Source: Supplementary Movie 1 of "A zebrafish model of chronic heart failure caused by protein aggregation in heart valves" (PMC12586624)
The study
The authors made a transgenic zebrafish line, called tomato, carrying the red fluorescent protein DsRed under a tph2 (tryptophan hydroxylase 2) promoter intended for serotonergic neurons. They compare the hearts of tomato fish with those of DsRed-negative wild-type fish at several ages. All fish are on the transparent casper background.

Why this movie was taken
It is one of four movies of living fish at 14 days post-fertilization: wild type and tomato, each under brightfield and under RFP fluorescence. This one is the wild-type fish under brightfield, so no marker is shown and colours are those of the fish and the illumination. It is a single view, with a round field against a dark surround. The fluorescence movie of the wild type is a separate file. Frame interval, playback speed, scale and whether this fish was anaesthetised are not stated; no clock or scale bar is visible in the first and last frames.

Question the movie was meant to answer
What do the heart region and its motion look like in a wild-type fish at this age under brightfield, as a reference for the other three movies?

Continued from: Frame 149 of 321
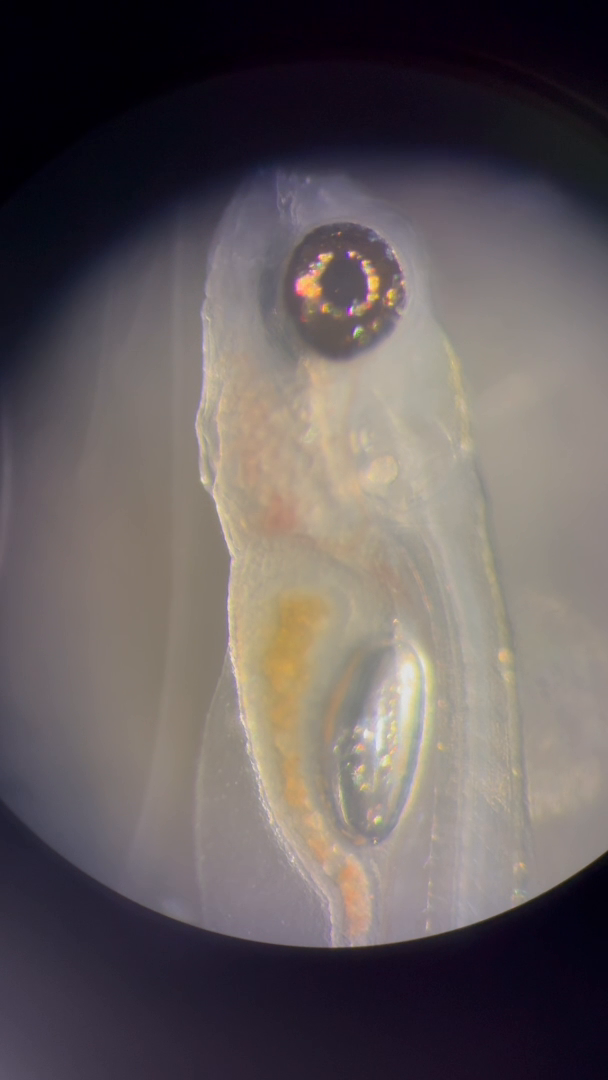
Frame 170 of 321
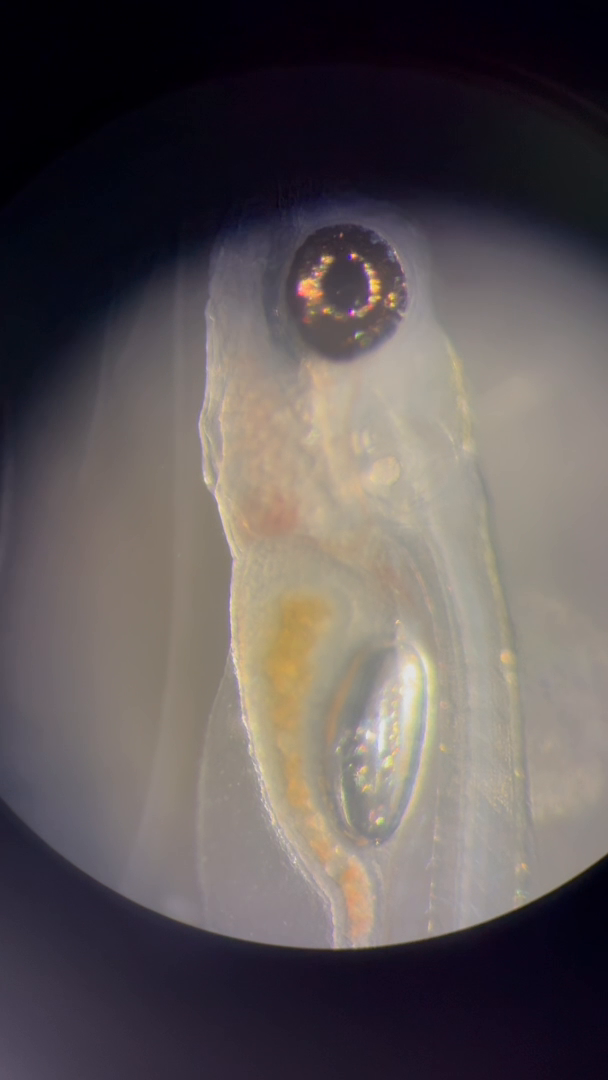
The larva takes another full breath, at an interval between its recent long and short ones. The mouth floor creeps inward until about frame 155, when it tucks in a little further and the gill membrane stands off as a smooth bow. At 156 to 158 the jaw tips part, the membrane lies flat and the floor swings outward. By 159 the jaws have closed with the floor at its fullest, and the membrane's rear edge has lifted. By 163 the floor is retracting and the membrane bulges again, then compression slows through 170. Expansion is therefore the quick, brief phase and squeezing the long one. This breath starts about 20 frames after the last.

The heart beats about twice in that time. Its blood signal moves from a deep pool at 149 to the throat surface at 153, is deep and compact at 159, superficial at 163, and deep at 167, spreading toward the throat by 170 as atrial emptying probably begins. These cycles of about nine frames match the earlier beat. The ratio is nearer two beats per breath than the three seen early in the movie, because breaths come closer together on average while the heart rhythm holds.

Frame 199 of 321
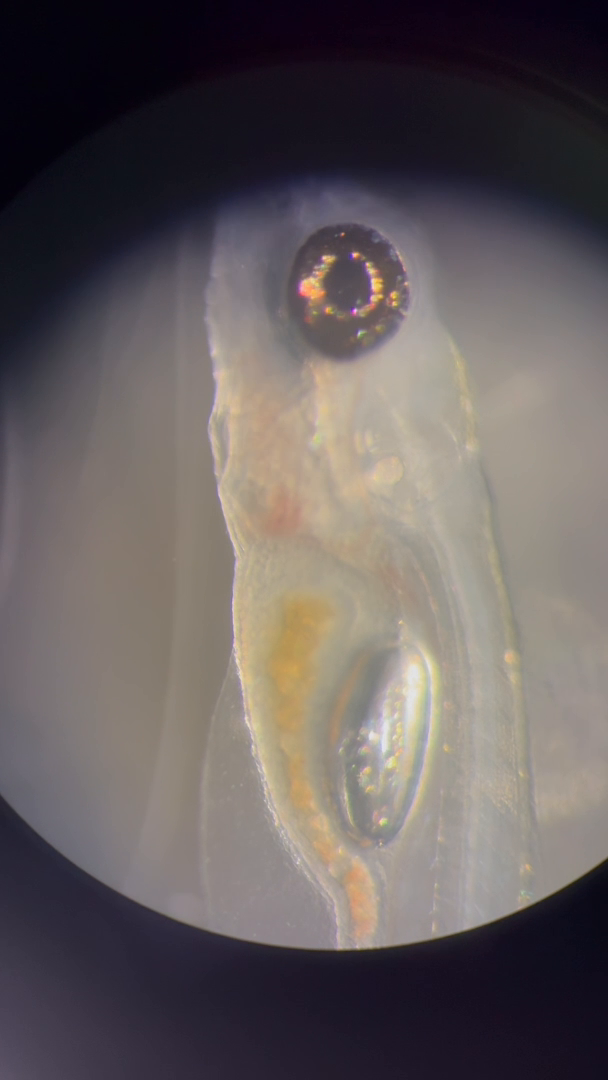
The larva takes another breath, squeezes its throat for a long time, and is just starting the next breath as this stretch ends. The mouth floor creeps inward until the gill membrane's rear edge closes at 175, leaving the membrane as a smooth bow. The floor then swings outward to its fullest by 177 to 178, and retracts from about 180, more slowly through 198. This breath starts about 20 frames after the last. At 199 the membrane's rear edge lies against the throat again in the same smooth bow, and the floor has just begun to move outward from its most drawn-in position. The bow is therefore an early sign of breathing in, with the rear exit closing before the mouth cavity enlarges. Shadow over the snout hides whether the mouth opened at 175 to 178.

The heart keeps shifting blood but slows a little. The ventricle fills near the throat surface around 172, 181 and 191 to 192, with deep pools near 178, 189 and 199 to 200. The beats that had taken about nine frames now lengthen to ten or eleven. The change is small, and nothing here shows its cause. The iris pattern stays the same, so the eye holds its gaze.

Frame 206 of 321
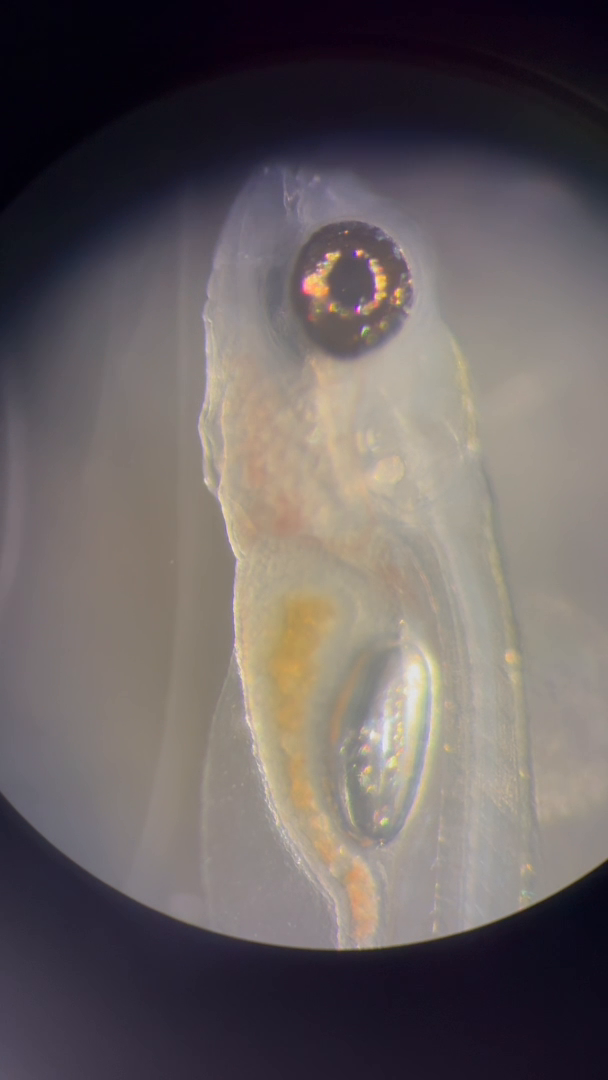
The larva breathes in and has begun to breathe out. The mouth floor swings outward between frames 199 and 201, is fullest at 201 to 202, and is well on its way back by 206. The gill membrane lies flat at about 200, then its rear edge lifts and it bulges outward from 202 to 203, as expected if the rear exit closes while water enters and opens as pressure reverses. This breath starts about 24 frames after the last, longer than the recent 20, so the spacing is still uneven. The jaw tips become clearer as shadow recedes and look parted around 200 to 201, though the full gape is not resolved. The eye shifts slightly with the head while keeping its iris pattern, so the gaze holds.

The heart goes through most of a beat meanwhile, again about eleven frames after the one before. Blood is deep and compact at 199 to 200, spreads toward the throat from 201, and is strongest near its surface at 202 to 203, then pales. By 205 to 206 a fainter deep patch remains with a rosy streak just in front of the ventricle, toward the gills, probably ventricular ejection into the outflow tract with early atrial refilling.

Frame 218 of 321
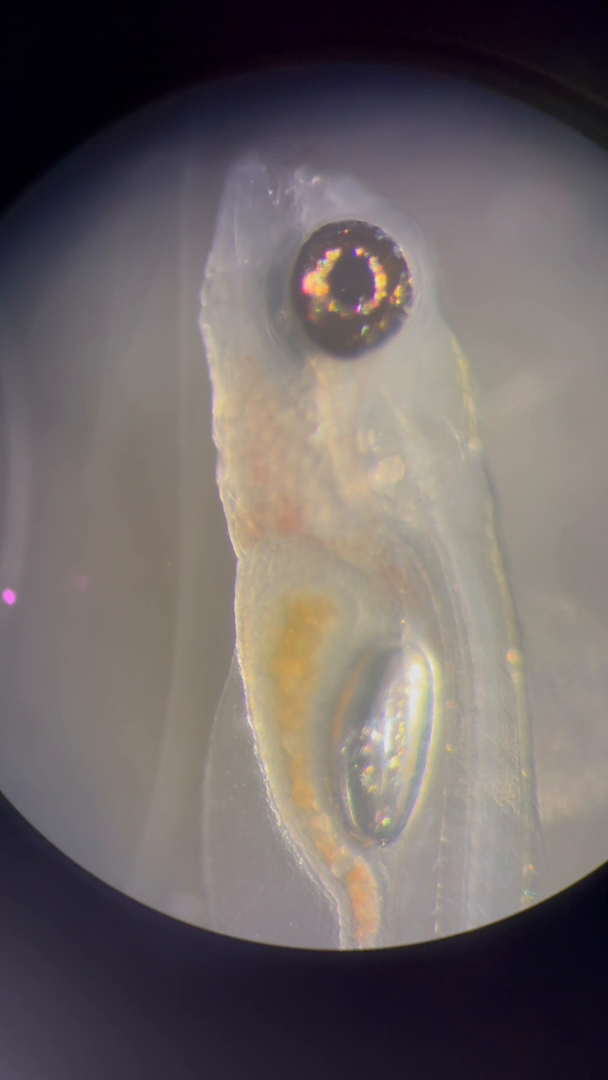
The heart makes its longest beat so far, and the larva then opens its mouth for another breath. Blood pools deep from about frame 206 and the pool grows steadily through 213, while the rosy outflow streak fades and the throat surface stays pale. The atrium is therefore probably filling for longer than before without emptying. Only at 214 to 216 does the blood shift to the throat surface, as atrial contraction loads the ventricle, and by 218 it lies deeper again, fitting ejection with early atrial refilling. This superficial filling comes about 13 frames after the last, against the usual nine or ten. The lengthening falls in the filling phase, as expected if the pacemaker fires late. Vagal slowing could do that, but nothing here tests it.

Through frame 216 the larva is still breathing out: the mouth floor creeps inward while the gill membrane stands off the throat and slowly subsides. At 217 the membrane's rear edge closes as the jaws begin to part. By 218 the lower jaw has swung away from the upper jaw, widening the cleft at the snout, the mouth floor has moved outward, and the membrane lies flat. This breath starts about 18 frames after the last, so the heart beats only once between the two inspirations before its next contraction. The eye's iris pattern stays unchanged, so its gaze holds.

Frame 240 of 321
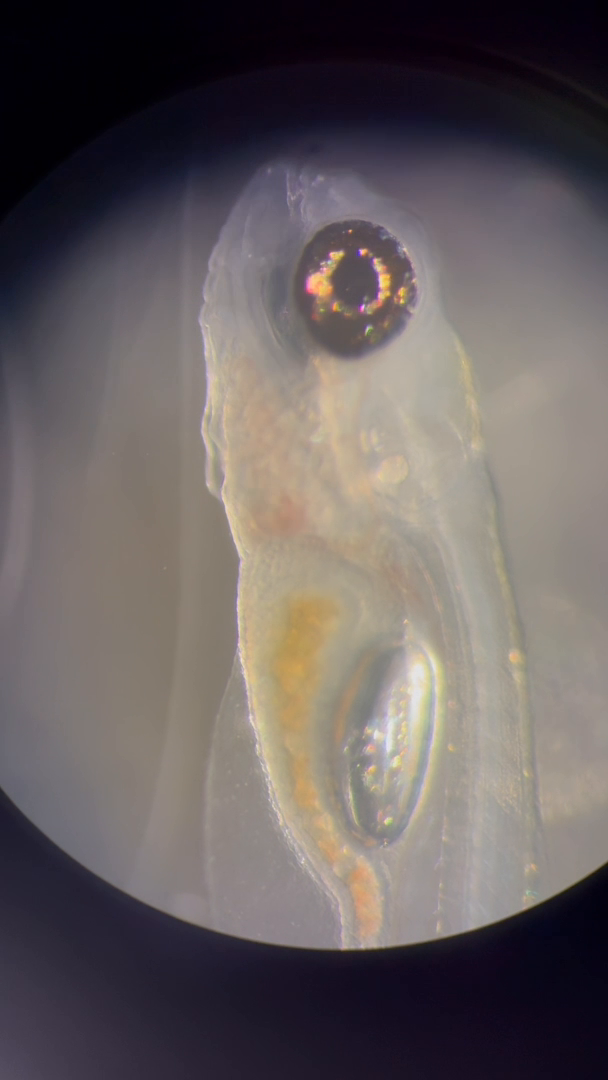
The larva completes one full breath out and begins another, and the sequence shows how its pump is timed. By frame 219 the rear edge of the gill membrane has begun to lift, and by 220 the lower jaw has swung shut while the mouth floor is still at its fullest. The jaw muscles therefore probably close the mouth before compression builds, so that water leaves past the gills rather than back through the mouth. By 222 the floor is drawing inward and the membrane bulges, and the floor slows by 229 to 233. At 235 the membrane's rear edge closes as the jaws part, at 236 the mouth gapes with the membrane flat, and at 240 it is closed with the membrane bulging. Gape to gape takes about 18 frames, the same as the previous cycle.

The heart returns from its long beat to its usual pace. Blood lies deep at 222, near the throat surface at 224 to 225, deep at 229 to 231, superficial at 233, and deep and compact at 236 to 240. This fits continued alternate filling of atrium and ventricle, at about nine frames per beat or two beats per breath. Two breaths are too few to show whether the two rhythms are coupled.

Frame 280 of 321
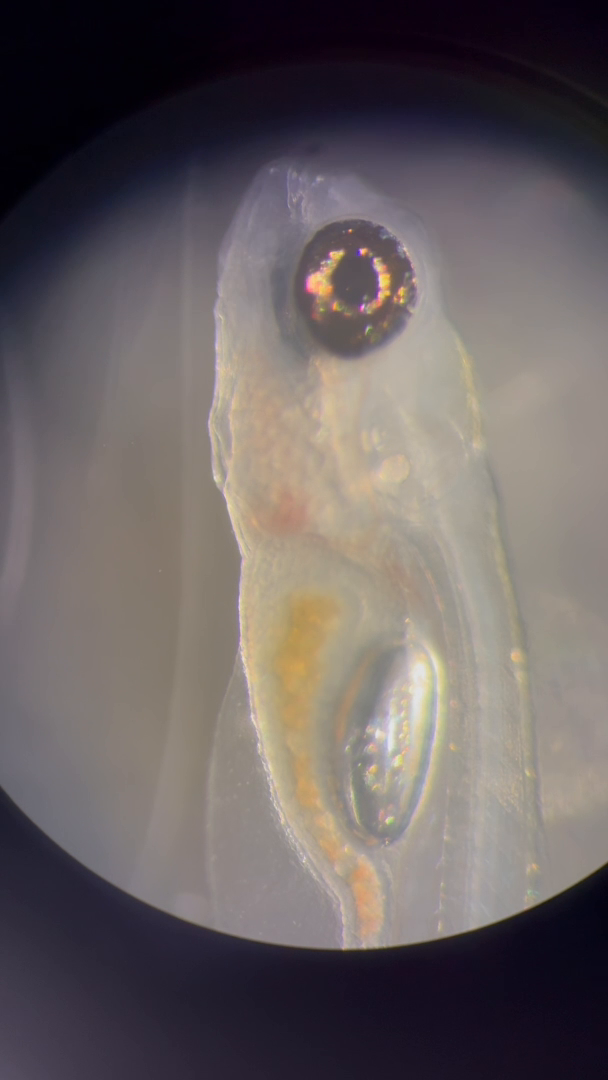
The larva takes one more breath and then holds a long, slow squeeze, so its breathing may be slowing again. The mouth floor draws inward from frame 240 to about 256. At 257 the gill membrane's rear edge closes in a smooth bow, at 258 to 259 the jaws gape with the membrane flat, and by 260 the floor is at its fullest as the jaws close and the membrane's rear edge lifts. The floor has retracted by 267 and creeps further in through 280. This breath starts about 22 frames after the one at 235, compared with 18 before. The next expansion has not begun 20 frames later, so the two-beats-per-breath ratio may also not be fixed. Such irregularity could reflect changing drive from the hindbrain, but nothing here tests that.

The heart keeps moving blood between a compact deep pool, seen near 240, 247, 257 to 259, 267 and 278 to 280, and the throat surface, near 242, 252, 261 and 272. This fits continued atrial and ventricular filling. Beats now take ten to eleven frames rather than nine, so the heart has probably slowed slightly too, although one repeated frame at 268 to 269 may stretch one of them. The iris pattern is unchanged, so the gaze holds.

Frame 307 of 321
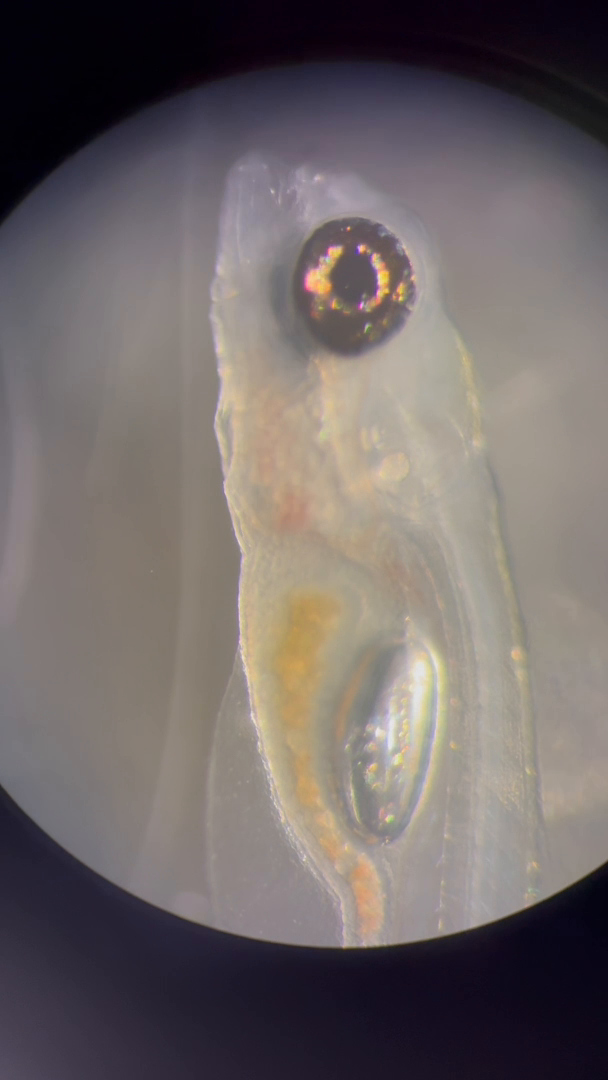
The larva takes a delayed breath and then quickly starts another, so its breathing varies from breath to breath rather than steadily slowing. The long squeeze continues through frame 286. At 287 the mouth floor tucks in and the gill membrane stands off as a smooth bow; by 288 to 289 the lower jaw gapes, the floor swings outward and the membrane lies flat. By 291 the jaws are closed, and by 293 the floor is retracting and the membrane stands off the throat. Compression eases to a creep through 303, then the mouth gapes again at 307. The last two breathing intervals are thus about 31 and 19 frames, probably reflecting changes in how long the hindbrain rhythm holds the compression phase.

The heart varies less. Blood lies deep at 280, 289, 298 and 307, probably in the filled atrium, and nearer the throat surface around 283, 292 and 302, giving nine to ten frames per beat, slightly shorter than the eleven just before. The long breath contains three beats and the short one two, so breathing changes without a matching change in heart rate. Both recent gapes coincide with deep blood, but the one at frame 54 met superficial filling, which argues against fixed coupling.

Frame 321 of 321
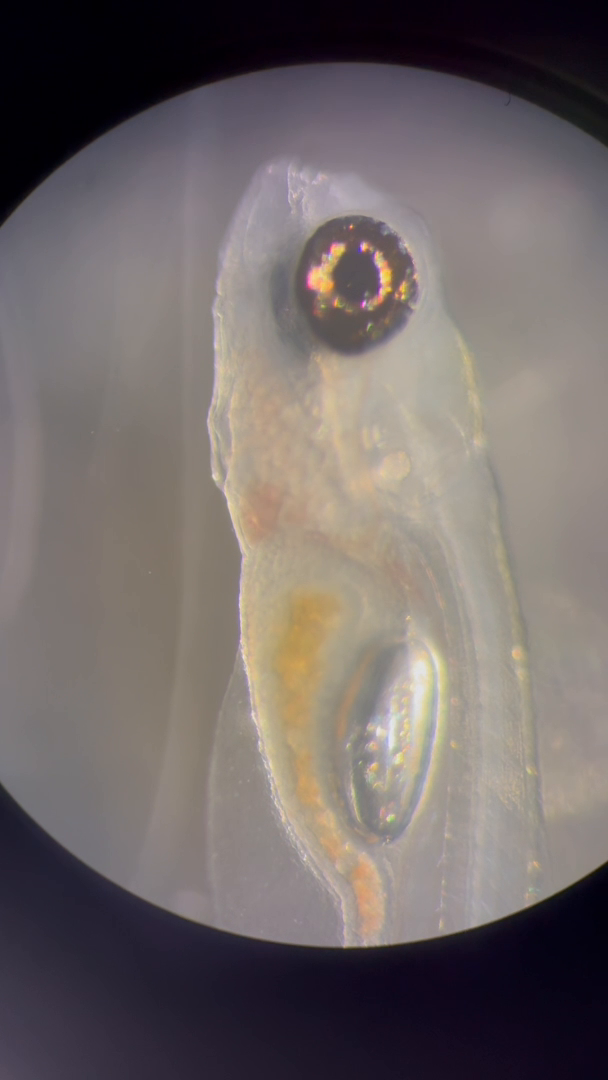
The larva finishes its last recorded breath in and is squeezing its throat again when the movie ends. The mouth floor is at its fullest by frame 309, as the lower jaw swings up. By 311 to 312 the jaws are closed, the floor is retracting and the gill membrane bulges outward, so water is probably leaving past the gills. Compression then slows to a creep through 321, with no new gape.

The heart keeps its pace through both phases. Blood lies deep at 307 to 309, reaches the throat surface at 311 to 312, pales at 314 as the streak toward the gills reddens, and pools deep again at 316 to 319. It is superficial once more at 321, probably in a freshly loaded ventricle. The two superficial fillings are about ten frames apart.

This wild-type reference therefore shows a heart that beats every nine to eleven frames, with one longer beat near frames 203 to 215, alongside more variable breathing. The chamber identities remain inferred, and without a frame interval the rate cannot be given in beats per minute.

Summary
The larva runs two pumps side by side. Its heart sends haemoglobin-rich blood toward the gills, while its jaw and throat draw water over them. Blood collects in a compact pool deep in front of the abdomen (frames 22, 41–42, 316–319), probably the filling atrium. It then moves to the throat surface (35–36, 321), probably the filling ventricle, and pales (19, 37, 314) as a streak toward the gills reddens about three frames after the ventricle is fullest, probably the outflow tract. A beat takes about nine frames until about 170 and nine to eleven afterward, with one of nearly 13 frames (203–215).

Each breath starts as the gill membrane closes onto the throat. The mouth floor then swings quickly outward, with the jaw visibly open at 54, 218, 236, 289 and 307. The jaw closes, the membrane bulges, and a long compression follows. Fourteen breaths start, at about 23, 53, 79, 95, 120, 136, 156, 175, 199, 217, 235, 257, 288 and 307. They are 16 to 31 frames apart in no steady trend, with two or three heartbeats each. Between 77 and 78 the eye probably rotated in one frame, with a slight body jolt, and largely held its new position. Chamber walls, valves and water flow were never resolved.

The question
The movie answers this partly. The wild-type heart region is a haemoglobin-tinted area low in the throat, behind the gills and against the front of the abdomen. Its motion is an alternating shift of blood between a deep site (22, 199, 316–319) and the throat surface (35–36, 321), followed by reddening just in front of the ventricle (20–22, 205–207). The brightfield tomato movie shows a deep chamber, a superficial one and a bulb in front of it in the same arrangement, which supports reading these sites as atrium, ventricle and bulbus. The rhythm is nearly regular, but the deep pool kept growing for about seven frames before one late beat (206–213).

It is a qualitative reference only. Atrium and ventricle are inferred, heart rotation could add to the apparent shift, and chamber size, ejection and beats per minute cannot be measured. One fish also cannot show normal variation, so one pair of movies cannot establish a difference from tomato fish.

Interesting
1. Breathing intervals vary about twofold, 16 to 31 frames, while most beats stay within nine to eleven. The hindbrain may adjust how long compression lasts largely independently of the heart. Beats also lengthen around 180–213, mostly in the filling phase, which could be vagal slowing or uneven frame timing. I am sure of the breathing variation, fairly sure of the long beat, and not of either cause. Timed video of many larvae with and without atropine, plus hindbrain calcium imaging, would test them.

2. The valves of the breathing pump move in order. The gill membrane's rear edge closes at the start of expansion (79, 175, 217, 287), and the jaw shuts while the mouth floor is still at its fullest (159, 220), as the membrane's edge lifts. This would keep water moving one way. The posture sequence is fairly certain and the flow is inferred. High-speed video with dye or tracer particles would show it.

3. The iris pattern changes between 77 and 78 and then largely persists, probably a gaze shift. With sustained breathing, that suggests the fish was not deeply anaesthetised. In zebrafish larvae tricaine suppressed reflexive eye movements with only a marginal effect on heart rate (PMC8996001), so eye movement may reveal anaesthetic state better than the heartbeat. I am moderately sure, since body roll contributes. Tracking both eyes from above at known tricaine doses, with timed heart recording, would test both points.

